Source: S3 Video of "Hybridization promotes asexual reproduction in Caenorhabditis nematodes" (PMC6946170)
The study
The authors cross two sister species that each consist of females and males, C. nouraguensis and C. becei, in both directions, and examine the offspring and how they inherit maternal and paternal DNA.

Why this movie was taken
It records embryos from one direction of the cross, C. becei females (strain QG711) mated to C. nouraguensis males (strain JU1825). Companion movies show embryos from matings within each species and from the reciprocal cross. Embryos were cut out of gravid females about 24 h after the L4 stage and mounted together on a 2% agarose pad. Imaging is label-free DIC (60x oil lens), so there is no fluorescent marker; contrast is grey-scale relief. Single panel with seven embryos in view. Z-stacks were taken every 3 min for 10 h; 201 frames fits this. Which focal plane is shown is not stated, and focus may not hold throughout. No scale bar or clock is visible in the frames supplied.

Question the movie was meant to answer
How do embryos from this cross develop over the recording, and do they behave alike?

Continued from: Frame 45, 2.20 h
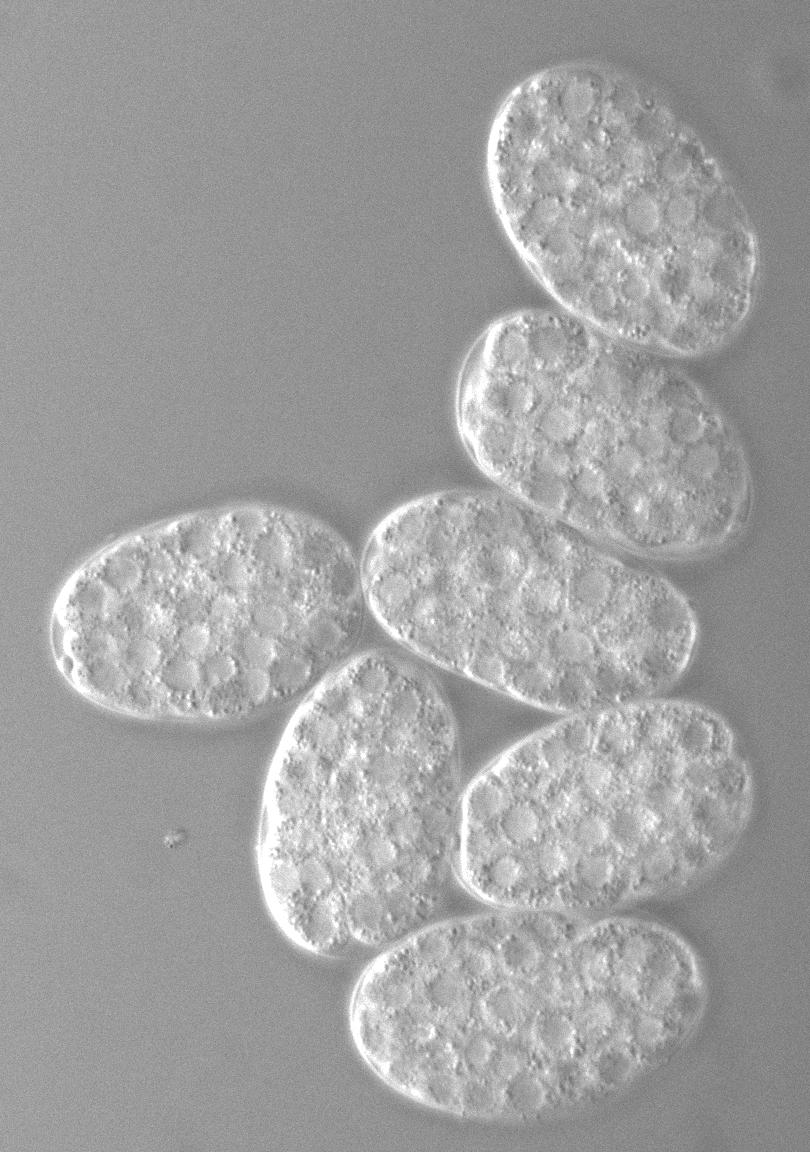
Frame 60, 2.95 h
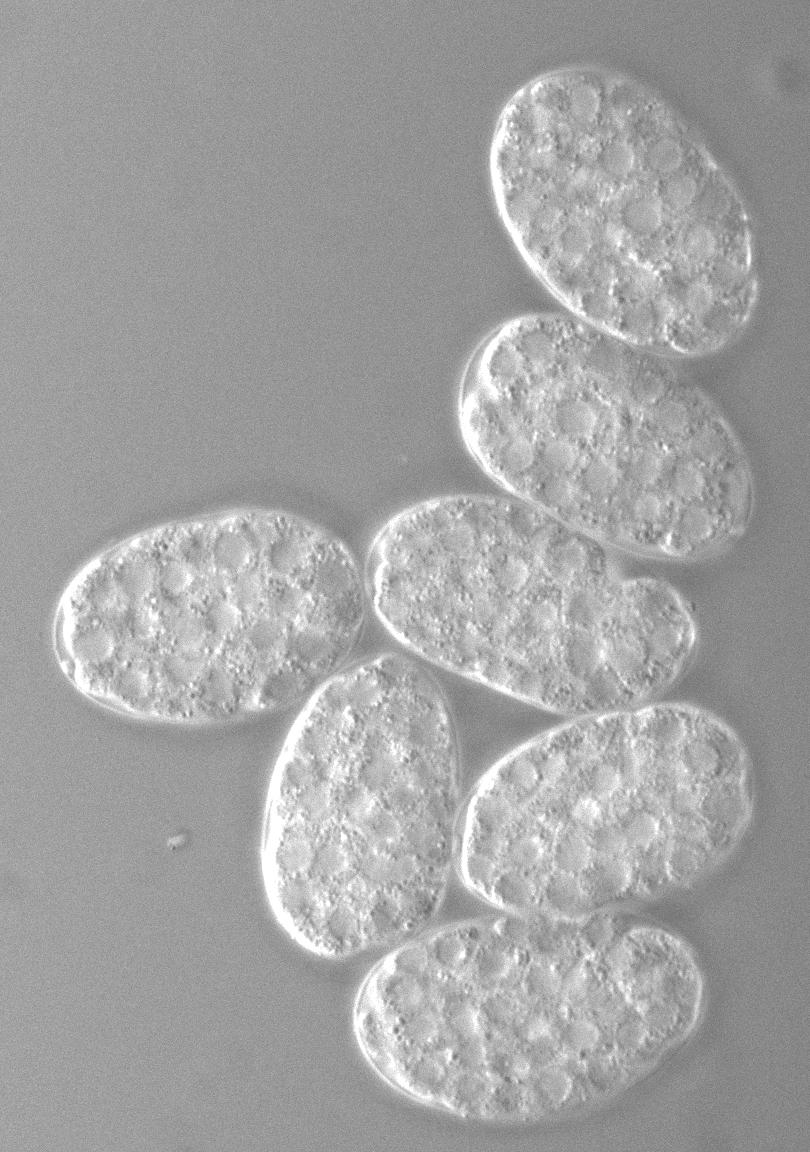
The hybrid embryos are shifting from rapid cleavage toward slower cycles, with cells now changing position as well as dividing. In the top embryo, a large central nucleus stays in place from 2.20 to 2.95 h, which fits an interphase of at least 45 min. Longer gap phases would allow more zygotic transcription, but normal slowing and hybrid delay cannot be separated here.

The middle embryo changes shape most: its upper margin dents near the right end by 2.60 h, and by 2.95 h the dent is a deep notch beside a rounded lobe of cells. This is probably local cell rearrangement or uneven adhesion; an early morphogenetic fold is possible, but no ordered epidermis or organ is visible. The lowest embryo's upper margin also becomes uneven by 2.95 h.

In the lower-left embryo, the lower-end cleft deepens at 2.30 h, then closes by about 2.70 h, so its cells can still re-adhere. The middle embryo's notch may likewise be temporary.

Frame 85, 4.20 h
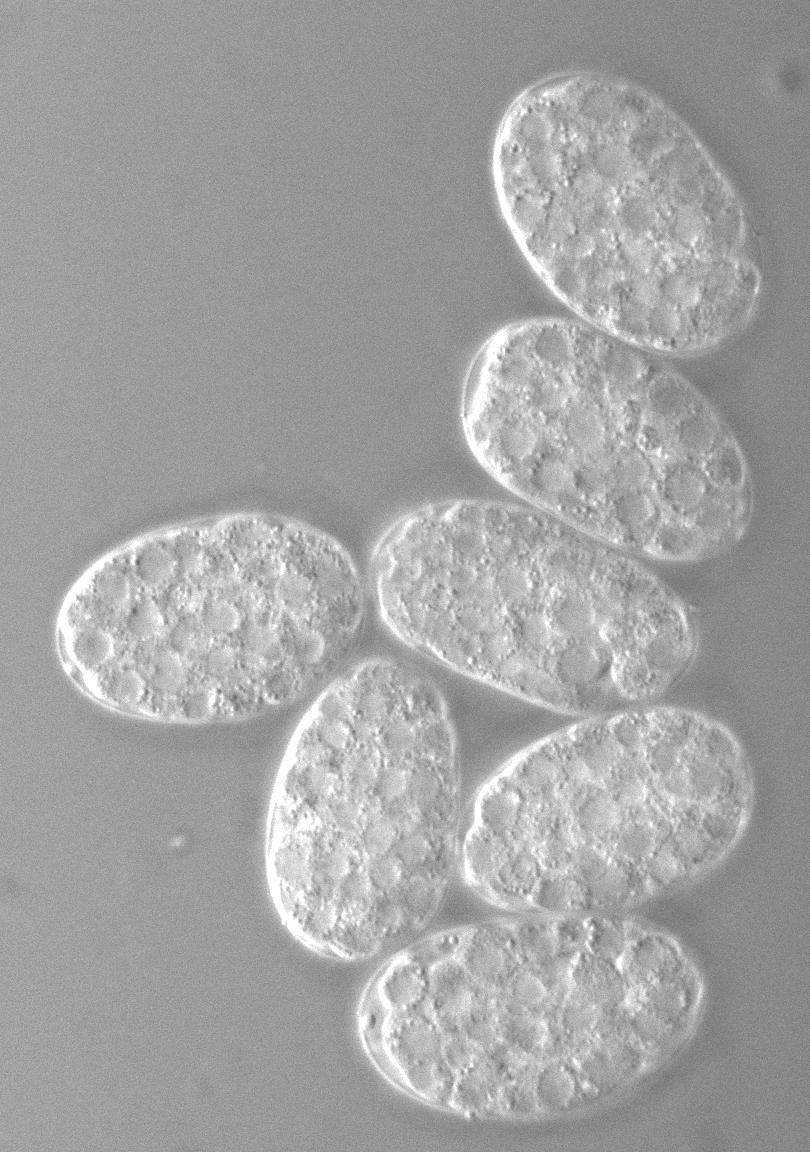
The hybrid embryos are falling behind: cells still move and re-adhere, but no wave of division visibly makes them smaller. Broad, smooth interphase nuclei crowd most embryos, and single ones do not divide at all: a central nucleus in each of the top two embryos and one at the leftmost embryo's left end stay intact throughout these 75 min. In the companion movie of C. becei embryos, filmed from a similarly early stage, all four that develop have bent or folded by 4.2 h, so slow species timing cannot explain this. Failure of zygotic expression from the mixed genome, or chromosome imbalance, could; neither is visible here.

In the middle embryo, the upper notch closes by about 3.45 h, but from 3.25 h a cleft near the lower right end isolates a granular, rounded lobe. Its left end also draws away from the shell, lined by small, pale cells, so this embryo may have divided more there than elsewhere. The top embryo develops a similar lobe at its lower right. These unmatched, local changes suggest uneven adhesion or cortical tension more than coordinated morphogenesis. No embryo is elongating.

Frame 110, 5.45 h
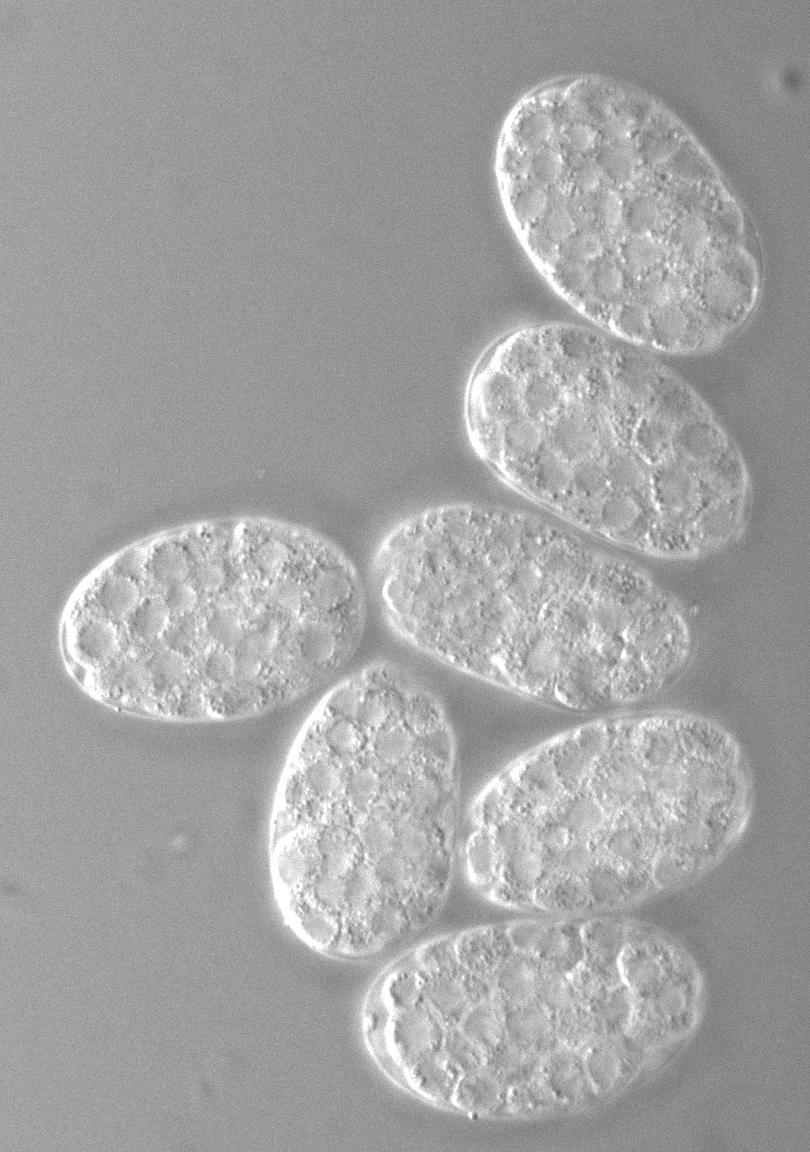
The hybrid embryos now look arrested as unpatterned balls of cells: the cells stay intact and change shape, yet make no organised tissue. After 75 more minutes, broad interphase nuclei still fill most of the plane, with no clear drop in size, and the same central nucleus of the second embryo from the top has now lasted since about 2.15 h. Companion embryos of both parent species, filmed for the same time, are bending or folding by now, so the hybrids have failed to start morphogenesis. Occasional divisions cannot be excluded.

What changes is mainly cell contact. In the lowest embryo, a curved boundary opens near the right end from about 4.40 h and still sets off nucleated cells at 5.45 h. In the lower-left embryo, a similar arc outlines a group on the left flank. The top embryo's lobe flattens back for a time after 4.80 h. The middle embryo's lobe loses its outline as new internal clefts appear.

Such unmatched remodelling suggests working actomyosin and adhesion without coordinated fates, probably from faulty zygotic expression or chromosome imbalance; neither is visible here.

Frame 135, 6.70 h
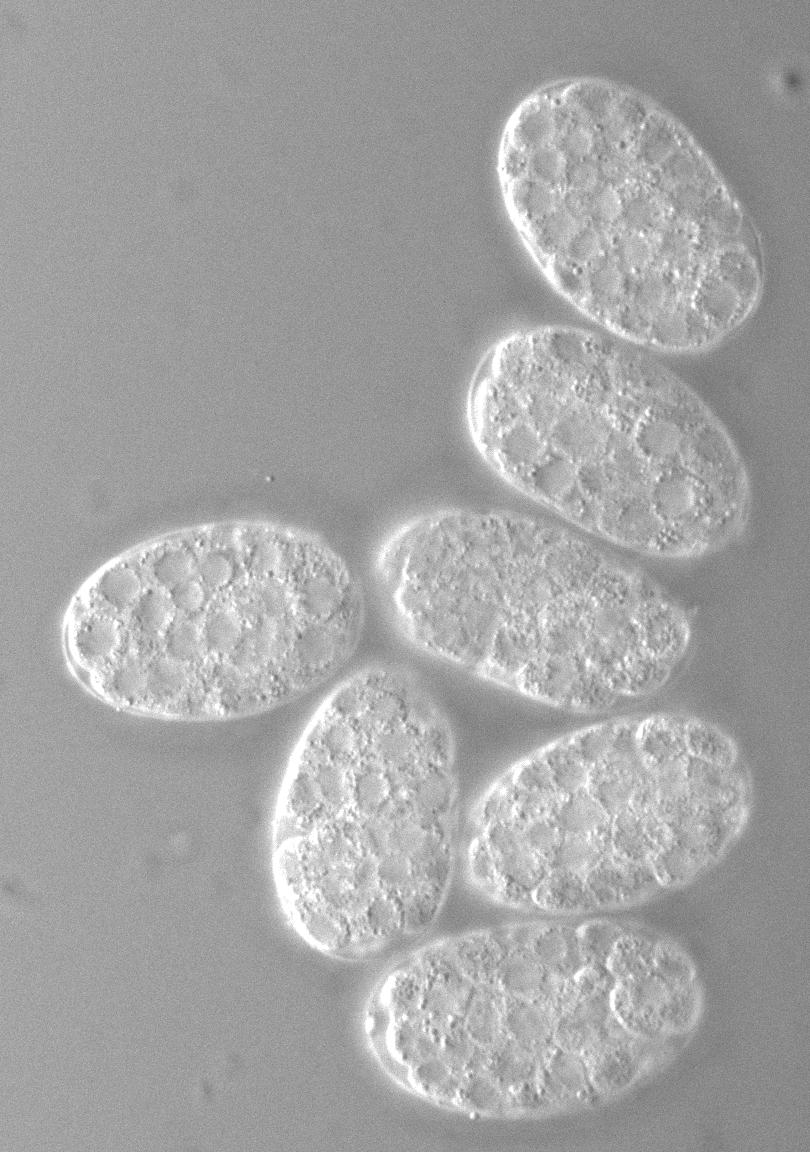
The hybrid embryos remain stalled: their cells keep adjusting contacts, with no epidermal enclosure, elongation or twitching. Embryos of both parent species in the companion movies are long, folded worms by this time, so slow development is no longer a workable explanation.

Groups of cells are rounding away from their neighbours. In the lowest embryo, the right-end boundary persists and closes around a granular, nucleated lobe. In the embryo above it, rounded cells at the upper right end are sharply outlined by 5.75 h and keep their borders through 6.70 h. The top embryo's lower-right lobe bulges again by about 5.85 h. Cortical tension outcompeting adhesion, without common fates to organise it, would probably produce such patches.

The middle embryo splits into two territories: from about 5.7–6.0 h its left half is finely textured with few distinct nuclei, while the right half holds coarse granules and rounded cells. Smaller cells or yolk partitioned unequally between lineages could produce this, as could local decline; focus may also contribute, because the left end lies away from the shell. The leftmost embryo still has clear nuclei, so the embryos share the failure but not its exact form.

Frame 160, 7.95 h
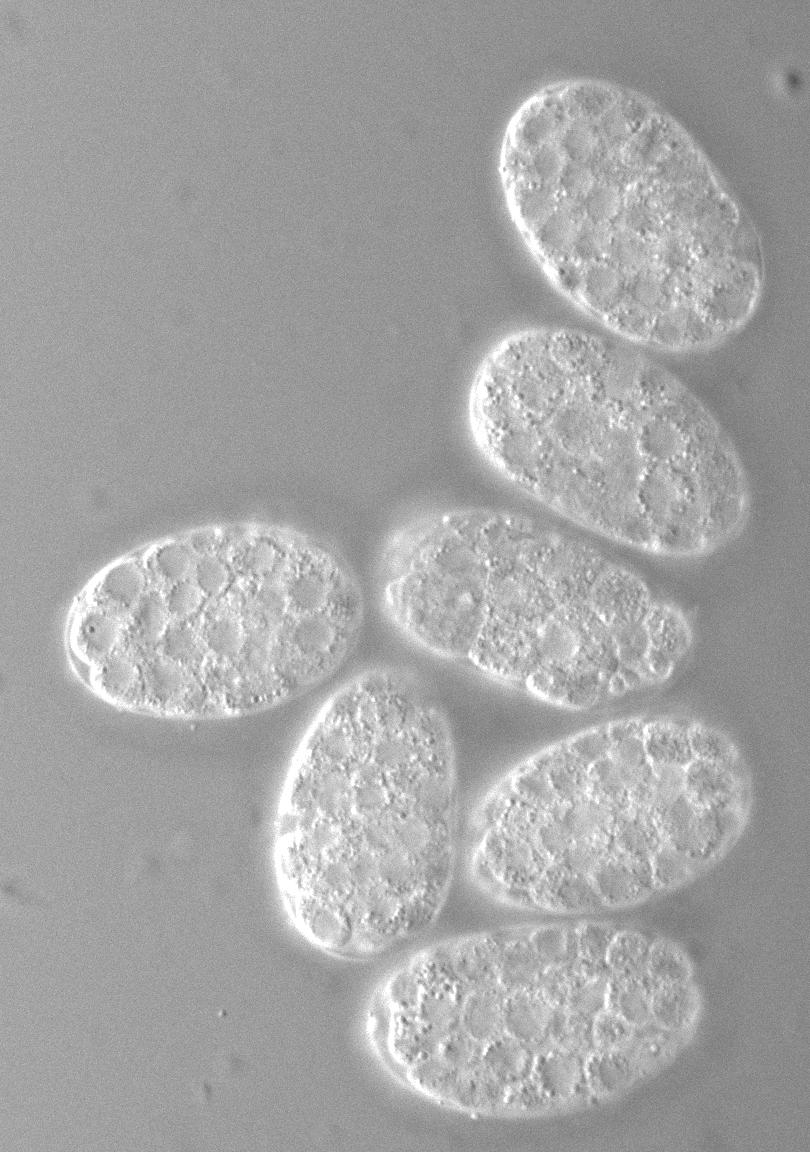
The hybrid embryos remain arrested without organs, elongation or twitching, yet their cells still remodel contacts. In the lower-left embryo, the arc on the left flank gapes into an open cleft by about 7.0–7.4 h, then narrows by 7.95 h, so whole groups of cells still pull apart and come back together. In the middle embryo, the border between its finely granular left part and the coarser right cells sharpens until it crosses the body by about 7.40 h. A smooth nucleus clears below the centre by 7.75 h, so some cells there are intact. By 7.95 h several small rounded bodies line its right end, either blebs or small cells detaching from neighbours; a weakening cortex or dying cells is possible but not established.

The second embryo from the top keeps its very large central nucleus. It has lasted about 6 h and grown from 2.15 to 6.95 h to roughly 1.8 times its first diameter, so this cell held interphase while its nucleus kept enlarging; DNA replication without division would fit, but DNA is invisible. In the lowest embryo, the right-end lobe resolves into several outlined cells, through separation, division or a focus shift. The top embryo's flank retracts from its shell near the lower-right lobe, while the leftmost stays compact.

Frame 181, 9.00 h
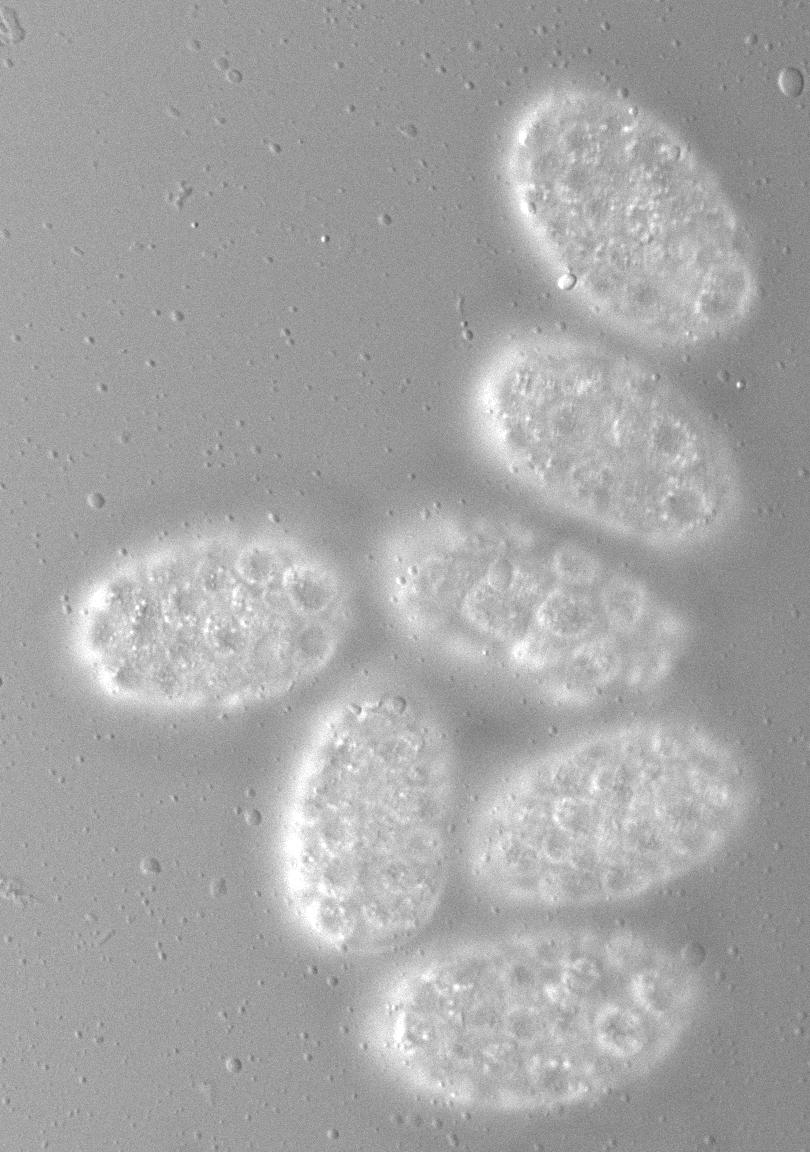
The hybrid embryos remain arrested: none elongates or twitches, and their cells keep rounding up as individuals instead of forming a sheet. In the top embryo, the lower-right lobe stands out as a discrete rounded body with a smooth centre by about 8.30–8.50 h. In the lowest embryo, a bold arc encloses nucleated cells at the right end by 8.10 h, and rounded cells persist there.

From about 8.25 h, and more strongly after 8.70 h, the focal plane drifts toward the embryo surface, so the general loss of clear nuclei is not evidence of death or mitosis. That shallower view still helps: the middle embryo shows separate, rounded cells, several with smooth centres, where enclosed epidermis would be expected in a normal late embryo. Cortical tension probably still exceeds adhesion, without the shared fates needed to build an epithelium.

The second embryo's large central nucleus is still distinct at 8.15 h, then narrows to a smaller smooth disc that remains at 8.35–8.55 h. That is what a plane climbing off the middle of a nucleus would show, so its breakdown or mitosis is not indicated. Whether the middle embryo's small end bodies were blebs stays unresolved, because they leave focus early.

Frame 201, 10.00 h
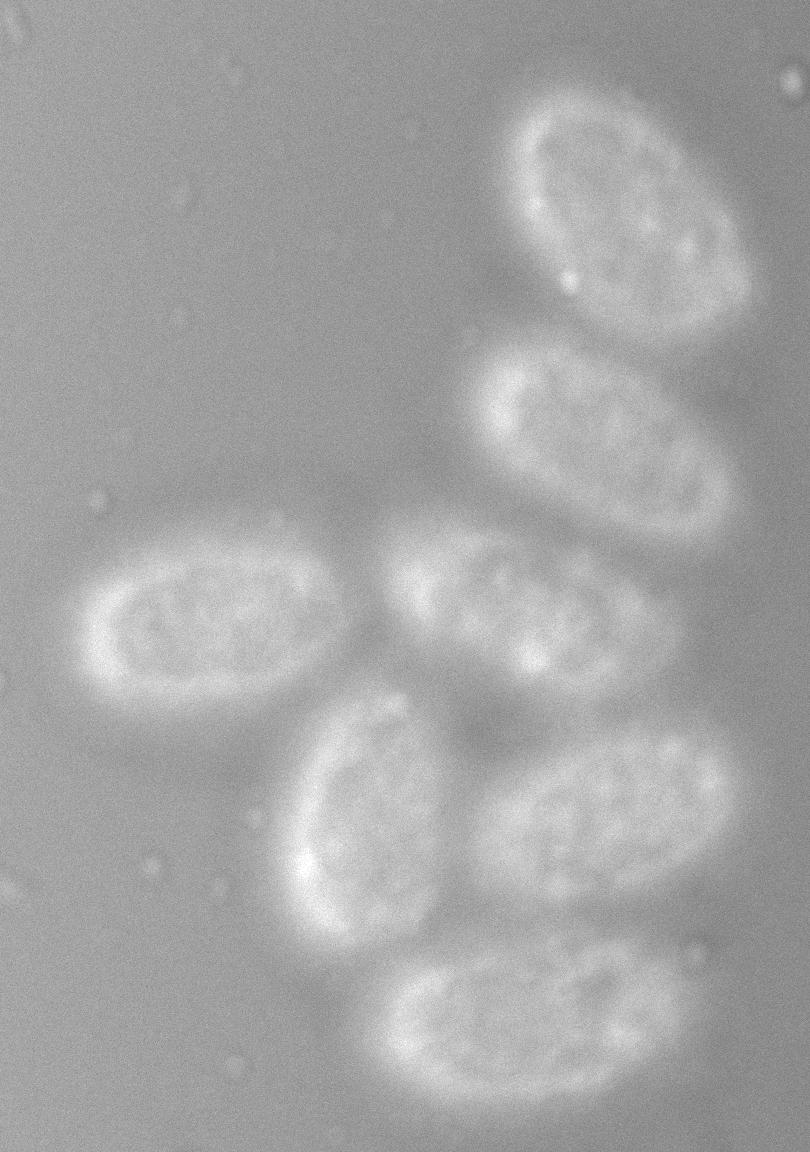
The hybrid embryos end the recording without elongating, twitching or hatching: each still fills its shell as the same oval mass, and the middle embryo keeps its irregular outline. Inside, nothing new can be read. Nuclei and cell borders fade in all seven embryos together, as does debris on the pad, so this is lost focus rather than nuclear breakdown or death. The last clear views, to about 9.35 h, still show rounded cells in the middle and lowest embryos and the top embryo's lower-right lobe. Whether the cells are alive at 10 h cannot be judged.

Overall, all seven embryos cleave, then fail to build a body, differing mainly in how their cells round up and separate. Maternal supplies probably carried the cleavages, with failure emerging once development needed balanced zygotic expression. Chromosome mis-segregation or incompatible gene regulation could each explain that; telling them apart needs labelled DNA or genotyping. Seven embryos cannot exclude rare survivors.

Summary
In each embryo, C. becei egg cytoplasm carries a hybrid set of chromosomes, and maternal supplies probably drive the first divisions. From 0 to about 2.2 h, cells cycle out of phase. Nuclei vanish within a 3 min step, new boundaries or clefts follow, and smaller nuclei reassemble, as in the lowest embryo by 0.20 h and the lower-left embryo from 0.85 to 1.15 h. Some neighbours already differ: one nucleus in the lowest embryo lasts about 40 min. By 2.2 h each embryo is a compact ball of many small nucleated cells.

Division then slows or stops. Broad interphase nuclei persist without a clear drop in size in most embryos, and single nuclei stay intact for hours: from about 2.15 to 8.15 h in the second embryo from the top, and from about 2.75 to at least 6.95 h in the leftmost. Cells still remodel their contacts, opening and closing clefts and rounding up in patches, most clearly in the middle, lower-left and lowest embryos. No epidermal enclosure, elongation or twitching appears before focus degrades from about 8.25 h. Failure of zygotic expression or chromosome imbalance would fit, but DNA and transcripts are invisible.

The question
The movie answers this partly, though the main outcome is clear. All seven embryos cleave, then stall as disorganised balls of cells without morphogenesis, so they behave alike in outcome. They differ in starting stage, division timing, and where and when cells round up; the middle embryo also separates into a fine-textured and a coarse-grained half. Frames at 0.00–2.20 h show cleavage; 2.95–5.45 h show the stall; 6.70 to about 8.25 h show persistent failure to elongate. The companion within-species movies make the contrast direct: from a similarly early stage, the four C. becei embryos that develop bend or fold by 4.2 h, and the six C. nouraguensis embryos that develop by 5.45 h. Maternal-species timing, or these mounting and filming methods alone, therefore cannot account for the failure of all seven. Later frames cannot show survival, and at 10.00 h only the unchanged outlines are informative. One plane cannot give the exact arrest stage, and this movie does not reveal how parental DNA is inherited.

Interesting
1. Embryos that start at different stages come to look alike between 2.2 and 5.45 h, with similarly broad nuclei, the middle embryo being a partial exception. This could mean the block acts at a particular developmental stage or cell number, perhaps when zygotic expression becomes essential; in C. elegans, depleting RNA polymerase II blocks gastrulation (PMC4991786). Confidence is moderate to low. Counting nuclei through full z-stacks with labelled histones would test it, as would comparing arrest with transcription-blocked controls.

2. Cells keep remodelling contacts for hours after visible division slows, as when the middle embryo's notch closes by about 3.45 h or the lower-left embryo's flank gapes and narrows between about 7.0 and 7.95 h. Contractility and adhesion may outlast cell-fate programs. The movement is clear; the mechanism is a guess. Labelled myosin, cadherin and tissue-fate markers would test it.

3. The second embryo from the top holds one central nucleus for about 6 h, and it widens to roughly 1.8 times its first diameter by 6.95 h. The lack of mitosis is well supported; that the nucleus is polyploid is a low-confidence guess, since protein import alone could enlarge it. DNA quantification and species-specific chromosome probes would distinguish these and check for loss of one parent's DNA.

